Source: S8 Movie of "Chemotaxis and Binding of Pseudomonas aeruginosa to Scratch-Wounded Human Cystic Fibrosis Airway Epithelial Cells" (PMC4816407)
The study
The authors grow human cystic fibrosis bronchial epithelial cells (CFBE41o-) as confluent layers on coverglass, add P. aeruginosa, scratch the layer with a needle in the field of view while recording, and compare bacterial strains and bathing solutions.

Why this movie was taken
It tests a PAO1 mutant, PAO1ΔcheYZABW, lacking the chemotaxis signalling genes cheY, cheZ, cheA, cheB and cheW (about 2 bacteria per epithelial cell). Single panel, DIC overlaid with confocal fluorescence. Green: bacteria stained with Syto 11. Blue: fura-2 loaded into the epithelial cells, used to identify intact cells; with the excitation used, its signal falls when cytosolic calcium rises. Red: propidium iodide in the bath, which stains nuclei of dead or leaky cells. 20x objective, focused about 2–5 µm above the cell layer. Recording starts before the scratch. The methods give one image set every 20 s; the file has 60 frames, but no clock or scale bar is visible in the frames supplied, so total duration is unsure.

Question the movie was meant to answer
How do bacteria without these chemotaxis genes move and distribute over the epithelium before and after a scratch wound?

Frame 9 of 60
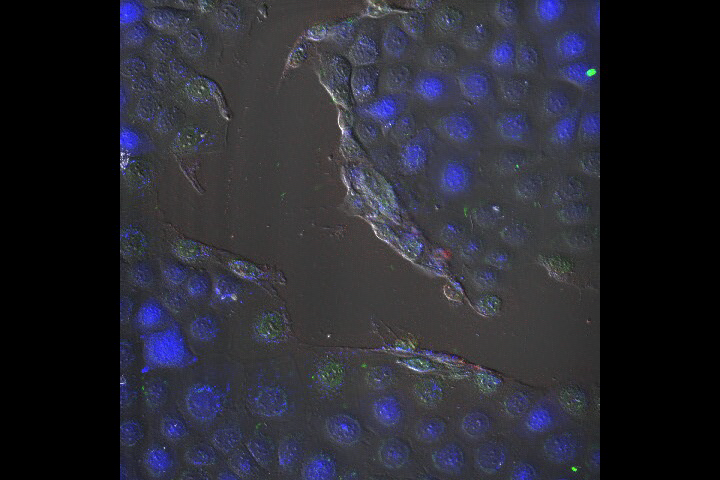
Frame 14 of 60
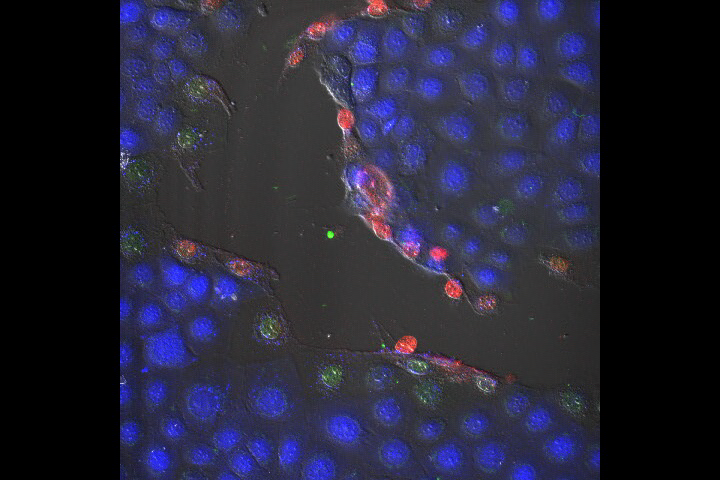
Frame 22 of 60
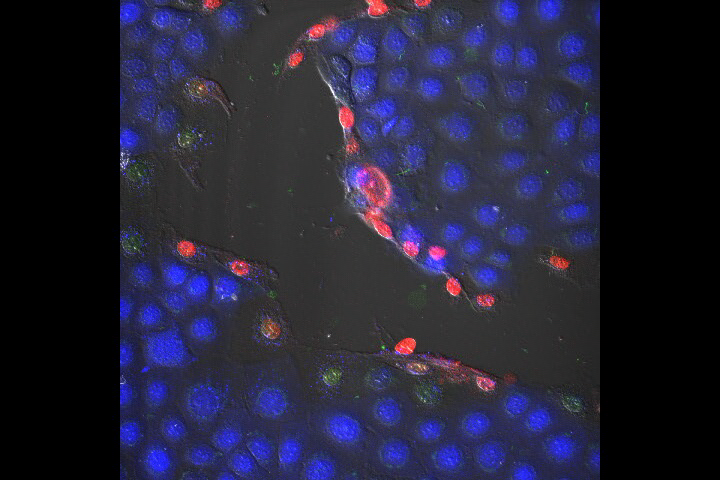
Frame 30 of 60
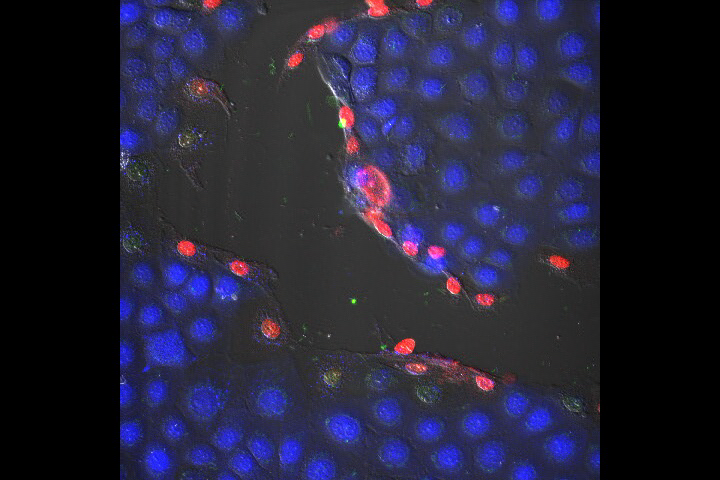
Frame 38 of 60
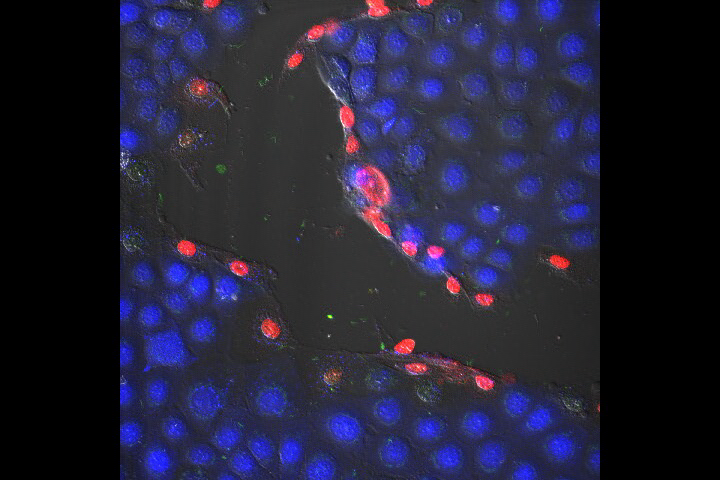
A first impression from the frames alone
Syto 11 enters damaged nuclei within one frame of the scratch, and propidium iodide replaces it minutes later on a separate schedule in each cell. Frames: many margin cells that have lost fura-2 show Syto 11-channel nuclear signal in the first wounded frame. Propidium iodide then takes over, by about frames 14-22 in some nuclei and not until frames 38-60 in others. Neighbours on one torn edge can differ by many minutes. Established knowledge: SYTO dyes are generally membrane-permeant, so it is odd that intact cells showed no obvious nuclear signal before the scratch. Inference: bath Syto 11 may be very scarce, or healthy cells may export or sequester it. The first step would then report loss of energy or transport, and the second a real membrane hole. If so, the sequence is a readout of graded injury with a window for rescue.

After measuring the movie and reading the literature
Some injured nuclei turn green before red
After a scratch in a sheet of airway cells, about half of the injured nuclei measured gained a green signal, probably dye from the stained bacteria, before or instead of the red dead-cell dye, and the red arrived later the further the cell lay from the gap.

The deciding tests are missing: there are no raw channels, no bacteria-free dye control and no block of dye export. What follows is what the overlay shows in one movie.

A needle tears a strip from an airway cell sheet. On the outer and lower rim, cells stay attached but injured. Their nuclei were no greener than intact nuclei beforehand. In the first wounded frame their blue fura-2 signal collapses for good, and green begins to fill the nucleus, half-risen by frames 9-11. Red propidium iodide then overtakes the green at frame 11 in some and 53 in others; one never crosses by frame 60.

This is not true of all injured nuclei. When I measured every region red at the end, 12 of 24 were red-dominant by frames 9-10, mostly on the inner torn edge. Eleven of 24 exceeded the usual green range of intact cells, and 7 of 24 kept green dominance to frame 17 or later. My first sample of 13 favoured the rim.

Simple artefacts are unlikely in the rim nuclei. Intact cells whose blue dips show no matching green. Green comes before red there. It persists in the three nuclei with least red, and falls in the ten with more. The sister movie S1, with GFP bacteria and no Syto 11, lacks a green nuclear stage, though gain may differ and bacteria swarm there. It does show blue gone by frame 13 and red only from frames 27-54 in six of six regions. Late propidium after early fura-2 loss is therefore not special to Syto 11. Other movies opened could not test the sequence.

The first reader proposed energy failure first and a hole later. The immediate, lasting blue loss instead favours a leak from the start, although calcium overload could contribute. Red also comes later with distance from the gap (rho 0.70, n=13, rough mask). Graded injury plus competition between two DNA dyes fits best, but source, leak size and competition are inferred. For half of the nuclei, simultaneous entry is not excluded.

Four nuclei show propidium speeding up late, and one cell partly regains blue and stays unstained. Resealing followed by a second rupture would fit; it is untested.

SYTO-high, propidium-low injury is published in yeast, and distance-graded propidium entry in bacteria. The source paper plots slow propidium rise (Fig 1B) and displays the green nuclei without comment (Fig 5A). The modest lesson is that Syto-stained bacteria may mark injured host nuclei, so green intensity alone need not mean bacteria.

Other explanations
Percentages are separate judgements; several can act together.
1. Redistribution of dye already in the cytoplasm or mitochondria: about 25% as main source. For: perinuclear ring in intact cells becomes a filled nucleus; ring absent in S1. Against: the ring could be autofluorescence (a faint ring is visible in one GFP S4 cell); gain differs; ring loss per cell was not proven.
2. Energy or efflux failure first, membrane hole second (first reader): about 8%. For: SYTO dyes are permeant; red delays are long. Against: blue is lost in the same first frame in 13 of 13; distance trend. Not tested directly.
3. Leak, partial resealing, second rupture: about 30% for the four accelerating cells (25, 24, 8, 21) and the one PI-negative cell 105, whose blue recovers 20 to about 45 of 157. Against: PI not calibrated; blue recovery may be calcium recovery.
4. Both dyes enter together and only sensitivity or binding kinetics separate them: about 30%, and not excluded for the 12 of 24 with no lead. Against in slow cells: green half-rises by frame 11 while cell 25 shows no red rise to frame 21.
5. Masking or bleed-through from fura-2: about 4%. Green stayed at 2-3 while blue dipped in ctl2, ctl5, ctl6.
6. PI bleed-through: under 2%; green precedes red in the rim nuclei.
7. Injury autofluorescence: about 8%; not seen in S1, but gain and swarming bacteria limit that control.

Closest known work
Nearest opened: PMC12157429 (preprint). Yeast: a damaged class with raised SYTO 9 and little PI; dead cells have muted green through competition and FRET. Same: the two-dye logic. Left as new: per-cell timing in mechanically injured human epithelial nuclei, with dye carried in by stained bacteria (source inferred).
PMC12663178 (opened): PI uptake in E. coli near one cavitation bubble; permeability falls with distance, with modelled resealing. Same: distance-graded PI entry. Differs: bacteria, one dye, saturating and not accelerating uptake.
PMC3599614 (opened): SYTO 13 in neurons labels cytoplasmic RNA and nuclear DNA and is toxic. Differs: no wound sequence in the passages read.
PMC4816407 (opened): source.
Not opened, openings only: PMC5910485 (YO-PRO-1, propidium and calcein after electric pulses), PMC12284284 (SYTO 9 replaced by PI in bacteria).

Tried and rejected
- Generality of green-first: narrowed after measuring all 24 PI-positive regions; my first 13 over-represented the rim.
- Fura-2 masking: rejected for the 13 (its first run, a check, gave no output).
- General bleaching of green as main cause: not supported, as three low-PI nuclei keep it.
- Dye conservation between ring and nucleus: indecisive; intact controls also rose 1.2-1.4-fold.
- S1 as control: no green stage, but swarming bacteria pull R-G down to -18 in regions.
- S13, S14, S12, S4: single grey channel; S13 shows bright bodies before the wound and loses focus at frame 17.
- Distance map: the mask is rough and leaks near cell 25.
- No exact literature match in nine searches.

